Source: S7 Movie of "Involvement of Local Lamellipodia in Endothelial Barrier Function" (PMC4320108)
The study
The authors film fluorescently tagged actin or VE-cadherin in living, confluent human umbilical vein endothelial cells (HUVEC), and compare cell-edge movements with measurements of how well the cell layer acts as a barrier. They test agents known to change endothelial permeability.

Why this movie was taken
It follows a cell-cell junction protein before and during treatment with thrombin (1 U/ml), an agent known to increase endothelial permeability. The cells express VE-cadherin-GFP (shown in grey, brighter means more signal). Before treatment the label is mainly at the cell periphery and in vesicles around the nucleus, with enough faint signal elsewhere to show the cell's footprint. The layer is confluent, but not all cells express detectable GFP, so dark areas may hold unlabelled cells. Single panel, wide-field fluorescence, about 16 s between frames on average. The printed clock runs from 52.8 to 105.9 min; a text label, absent in the first frame, marks thrombin addition. Scale bar 10 µm.

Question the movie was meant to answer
How do the cell edges and the VE-cadherin-GFP signal behave before and after thrombin is added?

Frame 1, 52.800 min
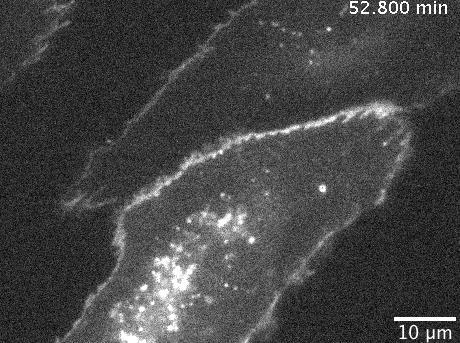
These endothelial cells line the vein as a single sheet, and VE-cadherin is the adhesion protein that seals it: its outer domains bind VE-cadherin on the neighbour, while its tail, through catenins, couples the junction to cortical actin. Barrier tightness therefore depends on adhesion and on how hard actomyosin pulls on it. From other work, thrombin cleaves PAR-1, raising calcium and RhoA/ROCK activity, so myosin contracts and junctions come under strain; the movie asks what the edges and VE-cadherin then do.

No thrombin has been added yet, and the junctions look intact. The central cell is outlined by VE-cadherin-GFP in a nearly continuous line, strongest where it meets the dimly expressing cell above, probably because both cells supply tagged protein there or their edges overlap. The line is finely serrated, with short oblique strands at the cell's tip, which suggests overlapping, locally remodelling membranes rather than a perfectly straight, static seam. Its other borders are thinner and fainter, and the darkness beyond them is probably unlabelled neighbours, not gaps. Clustered vesicles around the nucleus hold a large internal pool, which could be newly made, recycling or degradation-bound cadherin; one still frame cannot separate these, nor show edge movement.

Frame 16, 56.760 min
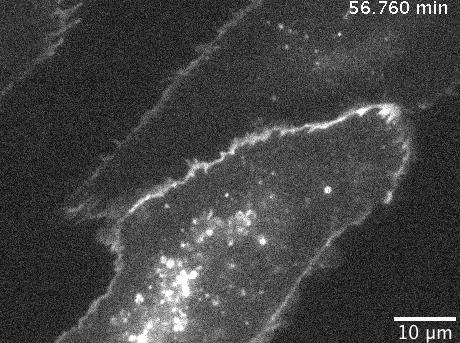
Before thrombin, the sheet is already remodelling its edges while keeping its junctions continuous. On its left flank the central cell pushes a faint, fan-shaped flap about 2-3 µm beyond the VE-cadherin line, most clearly in the last minute or two. On the opposite border small fringes flatten while a new faint flap appears farther along. These are probably local lamellipodia, built by Rac/Arp2/3-driven actin and sliding over or under unlabelled neighbours. In other endothelial work such overlaps let new VE-cadherin contacts form, but actin is not labelled here.

The bright shared seam changes from a broad, serrated band into a narrower, more kinked line, and the strands at the cell's tip gather into a compact patch. Shifting membrane overlap, uneven actomyosin pull, or both could do this, and part of the sharpening may be focus. No gap opens. The perinuclear vesicles rearrange locally, but the pool stays put, with no clear net traffic to or from the junction.

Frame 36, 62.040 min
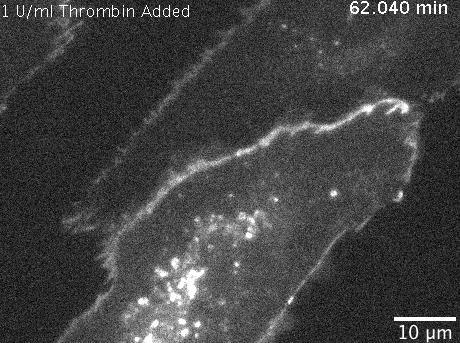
Thrombin has only just reached the sheet, so most of this interval is still baseline remodelling. Before it was added, the central cell and its upper neighbour smoothed their shared seam: the kinks and spikes along its left half flatten into a gentle curve by about 59.4 min, while a faint fringe appears on the neighbour's side. Shifting lamellipodial overlap or a more even cortical pull could explain this; thrombin cannot. On the left flank, the faint flap breaks up into short oblique VE-cadherin teeth by 59.7 min, also without thrombin. The upper neighbour's tapered end slides about 2 µm along that flank, while the central cell's vesicles shift about 1 µm in another direction, so the cells are probably migrating past each other and not just drifting. The compact patch at the tip separates again into oblique strands, then forms a small hook.

Focus is lost from about 60 to 61.8 min, so the dimming and broadening then do not show cadherin loss. With focus restored less than a minute after addition, VE-cadherin still outlines the cell, no gap is visible and the perinuclear pool remains. PAR-1 signalling may have begun, but contraction is not yet evident.

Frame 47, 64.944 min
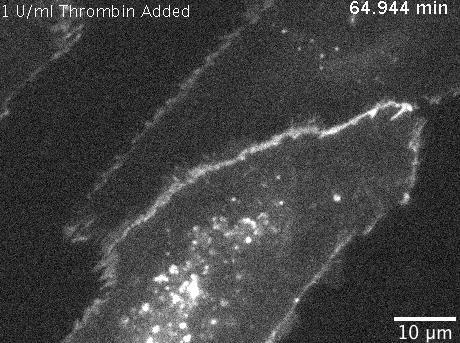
About three minutes into thrombin, the sheet still holds together, and nothing the cells do is yet clearly different from baseline. The oblique VE-cadherin teeth on the central cell's left flank become more distinct and spread along the border. They had already formed before thrombin, from a collapsing flap, so they do not by themselves show contraction. Contraction could be starting all the same: in porcine aortic endothelial cells, di-phosphorylated myosin is at the cell periphery within 3 min of thrombin and depends on Rho-kinase (PMC4750094).

The seam shared with the upper neighbour stays bright and continuous. Its central kink evens out while fine irregularities return, and the strand hooking back from the tip persists. Defocus explains the seam's temporary blurring around 63-64 min.

The upper neighbour's tapered end advances another 1 µm or so beside the left flank, and the VE-cadherin line that had linked it to the central cell shortens to a stub. That contact is being rebuilt or lost as the cells slide. A flap is again present on the opposite border and fringes persist beside the seam, so local protrusion has not stopped. Perinuclear vesicles reshuffle without obvious net VE-cadherin internalization.

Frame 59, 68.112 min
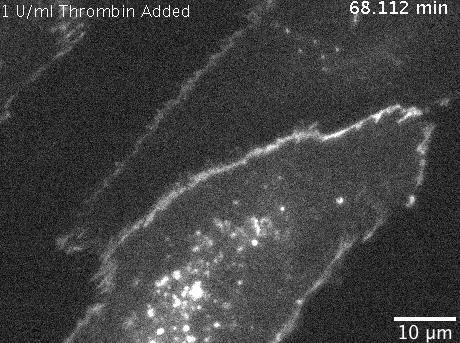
Some six to seven minutes into thrombin, the sheet is still sealed where VE-cadherin can be followed, and its cells are still extending instead of retracting. The central cell's tip and end border move about 1 µm farther outward than its interior vesicles. The upper neighbour's tapered end advances nearly 2 µm along the central cell's left flank, continuing the movement it had before thrombin, so the drug has not yet stopped the cells' spreading or migration.

The junctions change more in texture than in position. Near the central cell's tip, the seam's smooth cap gradually separates into staggered oblique strands. The teeth on the left flank persist as a short fan. Rising RhoA/ROCK-driven pull could produce both, but similar strands appeared before thrombin.

The faint flap beyond the opposite border fades, while the fringe midway along the seam persists. Local protrusion may therefore be weakening in places, although flaps also came and went at baseline. The perinuclear pool shows no net gain, so these frames give no sign of bulk VE-cadherin internalization.

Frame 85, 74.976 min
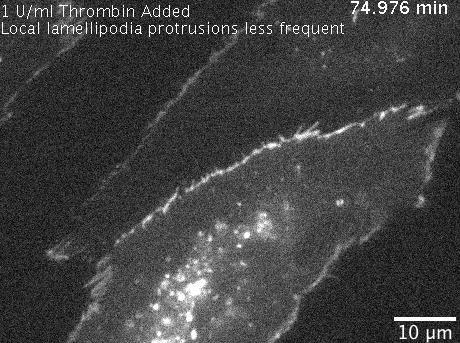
About ten to fourteen minutes into thrombin, the central cell's junctions reorganize clearly for the first time. The seam with the upper neighbour is still a nearly continuous, broad VE-cadherin band at 70.8 min. When focus returns at 73.9 min, it is a thin, straighter chain of short oblique strands with small breaks, and one break widens slightly by 75 min. The two frames are equally sharp, so both the thinning and the segmentation are real and happened within about three minutes. The left-flank teeth have also lengthened into separate, parallel fingers.

This pattern fits actomyosin pull on the junction, probably through RhoA/ROCK, plus loss of the membrane overlap that had broadened the seam. Few fresh flaps appear, in line with the authors' label, shown from 72.3 min, that local lamellipodia are less frequent; the mid-seam fringe is now discrete spikes. In other HUVEC work, thrombin turns linear junctions into such interrupted focal adherens junctions (PMC4947187). The breaks are gaps in cadherin signal, not proven holes between cells.

Wholesale retraction is still absent. The upper neighbour's tapered end advances almost 3 µm more, while the central cell's end border moves out by less than 1 µm and is slowing. The perinuclear pool shows no obvious net gain.

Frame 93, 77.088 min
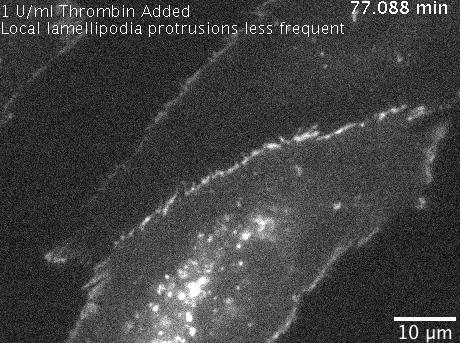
The junctions hold in their strained, segmented state about 15 minutes into thrombin, with little further retraction. The seam with the upper neighbour stays in place as a thin chain of VE-cadherin strands, and its small break persists without clearly widening, bridged by a fine arched thread. This suggests that pull and remaining adhesion are roughly balanced here, rather than the seam unzipping, although tension is not measured.

Edge activity stays low: no new broad flap appears. The mid-seam spikes fold closer to the junction and a fine spike on the opposite border disappears, consistent with weak Rac/Arp2/3-driven protrusion. The left-flank fingers partly merge, so those strands are still being remodelled.

The first weak point is the central cell's tip. Between the seam's last strands and the top of the end border, the faint signal that marks the cell's footprint has thinned into a small dark notch. The cell may be pulling back or thinning at this corner, where several cells meet, but the notch is still brighter than the unlabelled areas. Perinuclear vesicles jostle, with no clear net influx from the junctions.

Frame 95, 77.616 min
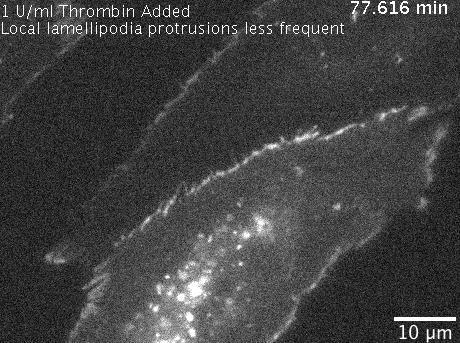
The junctions barely change over this half minute, so about 16 minutes into thrombin the strained VE-cadherin pattern looks stable on the scale of tens of seconds rather than in the midst of rapid unzipping. The seam with the upper neighbour keeps its position and its chain of strands. At the small break, a fine strand from one segment reaches obliquely alongside the end of the next, so the break is better read as two staggered, offset strands than as a widening opening.

No edge moves measurably. The outline of the opposite border near the end border looks slightly fuller, but by less than 1 µm, too little to call a lamellipodium. The dark notch at the tip persists. The left-flank fingers remain, and perinuclear vesicles only jostle, with no visible net cadherin uptake. Junctional remodelling is therefore slower than the flaps of the baseline period, which came and went within minutes.

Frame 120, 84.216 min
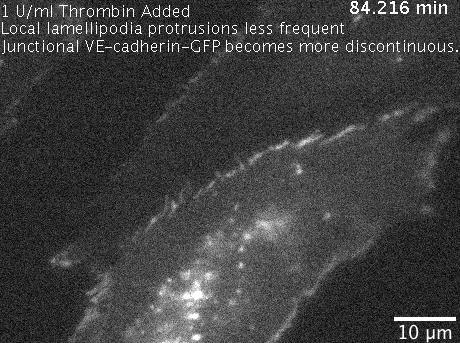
The central cell's junctions keep fragmenting between about 16 and 22 minutes into thrombin, and the sheet changes from spreading to holding or withdrawing. VE-cadherin along the seam with the upper neighbour is still mostly joined up to about 80 min, then separates into more staggered oblique strands, with extra breaks and longer mid-seam spikes by 82-83 min. The seam itself moves only about 1 µm. The final dimming is largely defocus, since vesicles blur too, but the new breaks came before it.

The cell edges turn at about the same time. The upper neighbour's tapered end, which had been advancing since before thrombin, stops at about 78-80 min and draws back roughly 1 µm. The left-flank fingers and the end border also stop moving outward. At the tip, the dark notch widens between the seam's last strands and the end border, and the footprint signal inside it falls to under a fifth of that in the cell's interior. The cell body is probably withdrawing from this corner while cadherin strands on either side stay anchored.

Sustained RhoA/ROCK-driven pull with scarce lamellipodia could do all of this, though reduced cadherin clustering or local uptake could also thin the seam. The perinuclear pool shows no net gain. Darkness at the tip does not prove an open hole, because an unlabelled cell may lie there.

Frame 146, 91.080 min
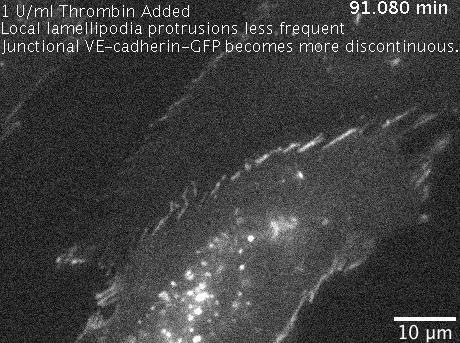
About 22-29 minutes into thrombin, the central cell's junctions continue to come apart into separate units. With focus restored, VE-cadherin along the lower half of the seam progressively splits into staggered oblique strands with clear spaces between them, and the mid-seam spikes lengthen and bend into a hook. The upper half keeps longer, brighter strands: by 91 min about half of the lower seam's length, but under a fifth of the upper's, has no cadherin signal clearly above the cell's interior. Adhesion is weakening unevenly, probably through continued actomyosin pull on the surviving clusters.

At the tip, the dark wedge deepens to about 6 by 3 µm, and its signal falls to that of the unlabelled areas, so the central cell's membrane has probably left it. This is local retraction at a corner between cells, with strands of VE-cadherin still standing on both sides. A second small notch opens beside the left-flank fingers, which draw inward by about 1.3 µm while the vesicles shift only about 0.5 µm. The upper neighbour's tapered end draws back another 1 µm.

The opposite border kinks, leaving a faint flap outside its VE-cadherin line, and moves slightly outward, so some protrusion or overlap persists there. Perinuclear vesicles look crisper through focus, without clear net uptake from the junctions.

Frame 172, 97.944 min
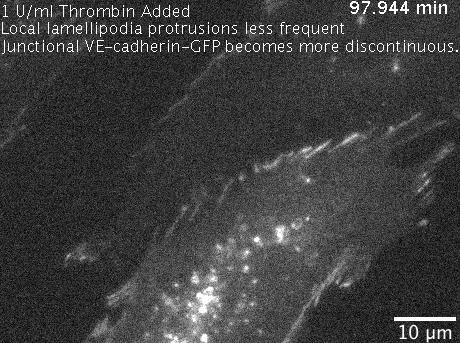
The end of the central cell now withdraws from its border, about 29-36 minutes into thrombin. The dark wedge at the tip spreads behind the end border, and between 94 and 98 min the edge of the cell's footprint retreats about 2 µm, opposite to the small shift of the vesicles. The end border's VE-cadherin stays behind as short parallel bars lying outside that edge, probably thin membrane tethers still anchored to neighbours. This is what contraction against surviving adhesions would produce, though tension is not measured.

The seam also keeps losing lateral continuity, most of all in its lower half, where sparse oblique strands and the hooked mid-seam spikes are separated by wide unlabelled stretches. The upper half still holds bright strands. Blur around 92-93.5 min and at the end of the interval is focus, but the sparse pattern is clear in the sharp frames between. Local uptake or declustering could also thin the seam.

The left flank shifts inward by about 1.6 µm, roughly twice as far as the vesicles, and the upper neighbour's tapered end draws back by a similar amount, so both cells are shortening there. The opposite border divides into parallel strands around its flap, perhaps as overlapping membranes separate. No new broad lamellipodium refills the spaces, and the perinuclear pool shows no gain.

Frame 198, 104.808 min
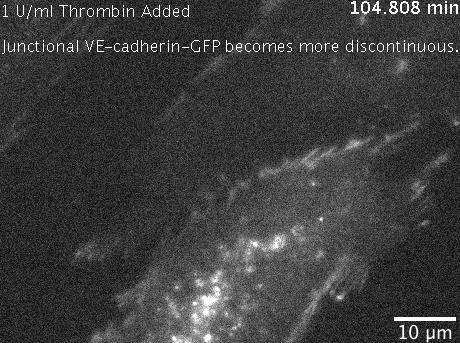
The central cell keeps pulling its end inward about 36-43 minutes into thrombin, without recovery. At the tip, the edge of its footprint retreats about 3 µm more, at roughly 0.4-0.5 µm per minute, while the vesicles shift slightly the other way, so drift cannot explain it. The dark wedge now lies behind most of the upper end border, whose VE-cadherin bars remain outside the cell body and move inward by less. Steady contraction that the remaining adhesions cannot fully hold is the likeliest cause.

The seam stays discontinuous. Its upper half still holds overlapping oblique VE-cadherin strands, and along the lower half curved strands are distinct at 99 min; their later fading coincides with defocus. The left flank and the upper neighbour's tapered end each draw in by a further 1.5 µm or so, again more than the vesicles. On the opposite border, the bright rim of the flap rounds up and slips back by 1-2 µm, perhaps folding membrane. The authors' label about rarer lamellipodia is gone after 98.7 min, but no broad lamellipodium is evident here.

Inside the cell, a compact perinuclear cluster draws out into a roughly 5 µm band, still elongated in the sharper frames from 101 to 103 min. Endosomes may be tubulating or simply lining up; no influx from junctions is visible.

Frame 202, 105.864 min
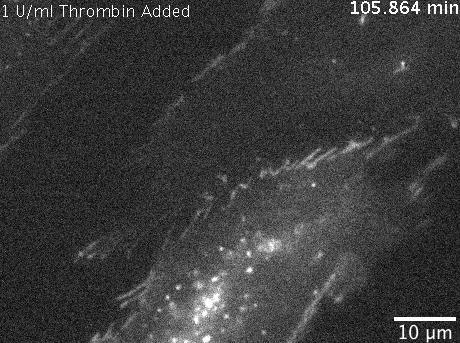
The sheet ends about 44 minutes into thrombin with its junctions still fragmented and no sign of resealing. The last minute brings little real movement: the junctions blur through 105.6 min, then refocus in nearly the same places. VE-cadherin remains as overlapping oblique strands along the upper seam, hooked pieces midway, and thin parallel strands running down to the left-flank fingers. The upper neighbour's far border is also broken into segments. At the tip, the central cell's body lies well behind the few end-border strands it has left.

The perinuclear cluster softens while other vesicles sharpen, which is a change of focal plane, not trafficking.

Overall, thrombin was followed by fewer broad flaps, a change from a nearly continuous seam to separate strands, and then withdrawal of the cell ends, which had been advancing before. Compared with the baseline, the VE-cadherin line is about two-thirds dimmer along the lower seam and half as bright along the upper, while the cell interior has not dimmed, so simple bleaching is an unlikely cause. Loss of membrane overlap and spreading of cadherin over more edge could account for it, as could real loss. Sustained actomyosin pull with little lamellipodial overlap probably explains the sequence; such junctions could leak, but neither tension nor permeability is measured here.

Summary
Endothelial cells seal the vessel lining by VE-cadherin binding between neighbours, coupled through catenins to actin. The seal depends on adhesion, actomyosin pull and lamellipodia that renew overlap (PMC7815704).

Before thrombin (52.8 to about 61.9 min), the main seam stayed continuous while faint flaps advanced and faded, oblique teeth formed on the left flank, and the cells slid and spread. For eight or nine minutes after addition the seam changed little in form, and the cell ends kept advancing. Between 70.8 and 73.9 min it became a thin chain of VE-cadherin segments and broad flaps were few. From about 80 to 91 min it split into staggered oblique strands, and it remained discontinuous until 105.9 min.

Movement reversed as well. The upper neighbour's tapered end advanced about 9 µm up to 78 min, then drew back 5-6 µm, against about 2 µm for the central cell's vesicles. A dark notch at the central cell's tip appeared by about 77 min and reached the unlabelled level by 91 min. From 94 to 105 min the cell's end withdrew about 5 µm, leaving VE-cadherin strands outside it. Sustained RhoA/ROCK-driven tension with reduced protrusion probably explains this, though neither signalling nor tension was measured.

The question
Largely answered for this field. Before thrombin, cell edges made small, reversible protrusions beside a continuous VE-cadherin line. The paper's baseline movie shows the same cells for the preceding 52.5 min: the seam never broke, and the central cell's end advanced about 7 µm more than its vesicles. Afterwards VE-cadherin became discontinuous (compare 64.9, 77.1, 91.1 and 105.9 min), the advance stopped at about 73-80 min, and the edges retracted at the corners between cells, with no visible recovery.

The junctional change and the reversal are clear. The protrusion change is less so: the authors' label, shown from 72.3 to 98.7 min, calls lamellipodia less frequent, but flaps are faint and one persisted on the opposite border. The VE-cadherin line ended half to two-thirds dimmer, which bleaching alone does not explain because the interior did not dim; focus and lost overlap still contribute. One field without a parallel vehicle control cannot prove causation, and dark areas are not proven holes.

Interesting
1. The central cell's body pulls away while VE-cadherin strands stay behind at its end border. The strands may sit on tethers held by neighbours, so adhesion fails between anchor points instead of along the whole border. Retraction is clear, tethering moderately likely. Test: label the membrane and the unlabelled neighbours, and measure traction forces.

2. The surviving strands share a slant, close to the central cell's long axis. In other endothelial work, discontinuous adherens junctions attach to the ends of stress fibres (PMC2845098), so cadherin may be aligning with actin bundles here. The pattern is clear, the cause moderately likely. Test: image actin alongside VE-cadherin, then cut bundles by laser or inhibit ROCK.

3. As the seam dims, the perinuclear VE-cadherin pool does not brighten; its signal falls by about 30%. Rearrangement may matter more than bulk uptake. Confidence is low, because focus varies, uptake could be matched by degradation, and small fluxes would be missed. Test: follow surface-labelled or photoconverted VE-cadherin, with and without endocytosis blocked.

